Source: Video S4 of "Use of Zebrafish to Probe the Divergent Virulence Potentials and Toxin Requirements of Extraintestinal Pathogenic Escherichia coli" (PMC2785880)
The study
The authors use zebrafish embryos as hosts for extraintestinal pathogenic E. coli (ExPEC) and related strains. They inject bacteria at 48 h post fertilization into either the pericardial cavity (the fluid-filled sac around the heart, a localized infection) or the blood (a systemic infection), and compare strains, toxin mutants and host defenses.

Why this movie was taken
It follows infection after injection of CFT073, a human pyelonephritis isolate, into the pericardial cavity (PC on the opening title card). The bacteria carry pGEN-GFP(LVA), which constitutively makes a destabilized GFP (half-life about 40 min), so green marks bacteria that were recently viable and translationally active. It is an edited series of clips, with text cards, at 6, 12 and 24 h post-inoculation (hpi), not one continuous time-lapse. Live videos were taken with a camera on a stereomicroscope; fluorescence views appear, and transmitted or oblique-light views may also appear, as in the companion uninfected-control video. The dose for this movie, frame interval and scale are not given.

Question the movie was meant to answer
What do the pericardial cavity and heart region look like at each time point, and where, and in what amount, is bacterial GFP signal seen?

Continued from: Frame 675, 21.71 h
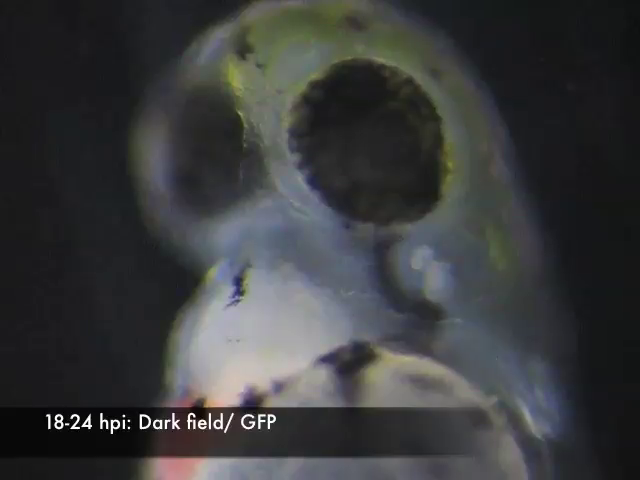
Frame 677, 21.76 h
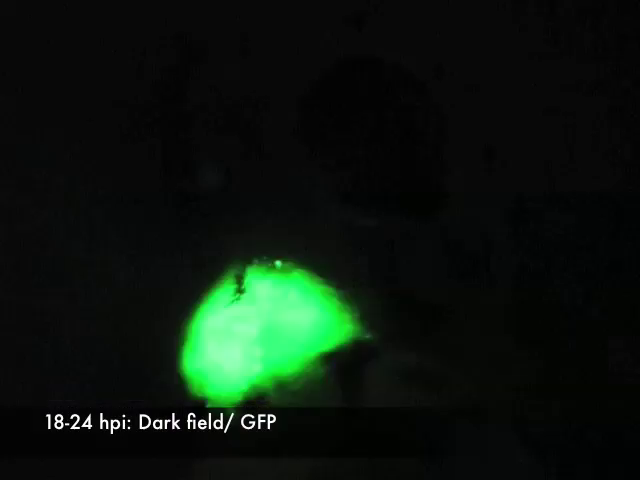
CFT073 has very probably multiplied to a dense population, filling the pericardial cavity by 18-24 hpi. GFP now occupies almost the whole sac, far brighter than the 12 hpi haze, and matches the white opacity seen in dark field, so bacteria probably account for much of that turbidity. Protein from the 12 hpi population should have decayed, so signal this strong means continuing synthesis, with enough oxygen for GFP to mature. Unknown exposure and possibly a different embryo prevent a measured increase.

No distinct bacteria-poor gap marks the heart, only a faint, slightly dimmer seam between two brighter areas. Bacteria overlying the heart, a small or collapsed heart, or saturated signal could explain this, so arrest remains unproven.

The pericardial lining still seems to hold most bacteria: GFP stops sharply near the yolk, and the head stays dark. The faint glow over the adjoining yolk is probably scattered light. The blood-tinted patch shows no clear GFP, but haemoglobin and the caption band could hide some, so bloodstream invasion cannot be excluded.

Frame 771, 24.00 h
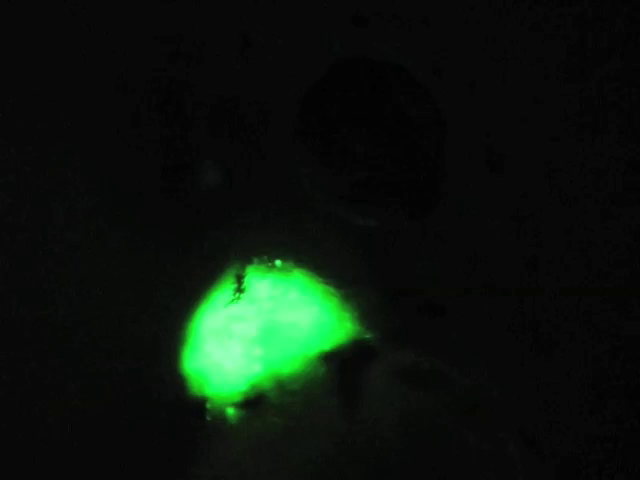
CFT073 holds the pericardial cavity at high density, and the heart no longer visibly stirs it. At 0-6 and 12 hpi, GFP over the heart region swung by roughly a fifth at every beat; here the brighter patches, faint seam and sac outline stay within about 2% over a stretch that would have held six beats. The small movement that remains carries the whole sac edge together, so it is a shift of the view rather than pumping. With the steady blood-tinted patch, this strengthens the case that the heart has stopped or beats very weakly, perhaps through toxin damage, inflammation or compression by the packed sac. Near-saturated GFP, or bacteria packed in front of the heart, could still hide small contractions, so arrest is not proven.

Removal of the caption uncovers small GFP foci just beyond the sac's main edge, beside the yolk. They are newly exposed rather than newly spread, and could be bacteria in a fold of the sac, inside phagocytes, or leaking at a wall breach or injection site. The head and most of the visible yolk stay dark, so infection remains mainly local; in the companion film of CFT073 injected into blood (Video S5), head, yolk and vessels glow by this time. Across the clips, CFT073 very probably outgrew host defenses, although exposure and embryo identity remain unknown.

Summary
The embryo's heart beats inside a closed, fluid-filled sac, so bacteria placed there are stirred by the heart while the pericardial lining separates them from other tissues. At 0-6 hpi, CFT073 gives a faint GFP haze with a few bright foci. The blood tint alternates between two chambers, and bacteria-poor gaps open and close in the same rhythm, one beat about every 16 frames, so the heart is beating. At 12 hpi the haze is broader and more even, and the beat continues about every 15 frames, as in an uninfected embryo (15-16 frames, Video S3); many bacteria are still suspended. By 18-24 hpi the sac is opaque and almost filled with intense GFP. Because GFP(LVA) is short-lived, this means continued protein synthesis and very probably multiplication beyond what phagocytes could control. The rhythm can no longer be found in dark field or GFP, and the blood-tinted patch at the front of the yolk holds steady, so the heart has probably stopped or become very weak. Head and eyes remain intact.

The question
The movie answers where the signal lies clearly, but its amount and the final state of the heart only partly. GFP is essentially confined to the pericardial cavity: faint and patchy at 0-6 hpi (11.16-13.50 h), a broader haze roughly twice as bright at 12 hpi (16.22-18.60 h), and intense, nearly sac-filling and partly saturated at 18-24 hpi (21.76-24.00 h). Dark field shows a sac translucent at the front with a pale dome on the yolk side first (8.86-11.11 h), a milkier-looking one with blurred chambers at 12 hpi (14.31-16.17 h), then an opaque one with a static blood-tinted patch (19.70-21.71 h); the uninfected cavity is dark and clear. Exposure, dose and embryo identity are unknown, so these brightness ratios are not counts of bacteria. In other work, CFT073 injected into the blood of embryos multiplied more than 1,000-fold by 12 hpi [PMC4894679], so growth of this order is plausible. Arrest and low-level bloodstream invasion remain unresolved.

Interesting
1. Each heartbeat displaces suspended bacteria while some foci stay fixed, suggesting free and attached or engulfed populations. I am confident of the two behaviours, but not of the cause of the second. Labelled macrophages and neutrophils, filmed at high speed with GFP bacteria, would test this.

2. Stirring and alternating blood tint persist at a near-normal pace at 12 hpi and are lost only in the dense-infection clip, where the GFP swing falls from roughly a fifth per beat to 2% or less. Failure therefore seems to come late, without an earlier slowing in these clips. It could follow toxin damage, inflammation or compression. I am moderately sure that function falls, but opacity or saturation could hide weak beating. A fluorescent heart-muscle reporter could measure beating in the same embryos, comparing hemolysin mutants at matched bacterial density, with draining of the sac to test compression.

3. The lining seems to hold even a dense population, yet GFP foci appear beside the yolk in the first and last clips. They might mark an injection site, a sac fold or an early leak; I am unsure which. Serial confocal imaging of one embryo with a labelled lining, plus bacterial counts from blood, would distinguish these.

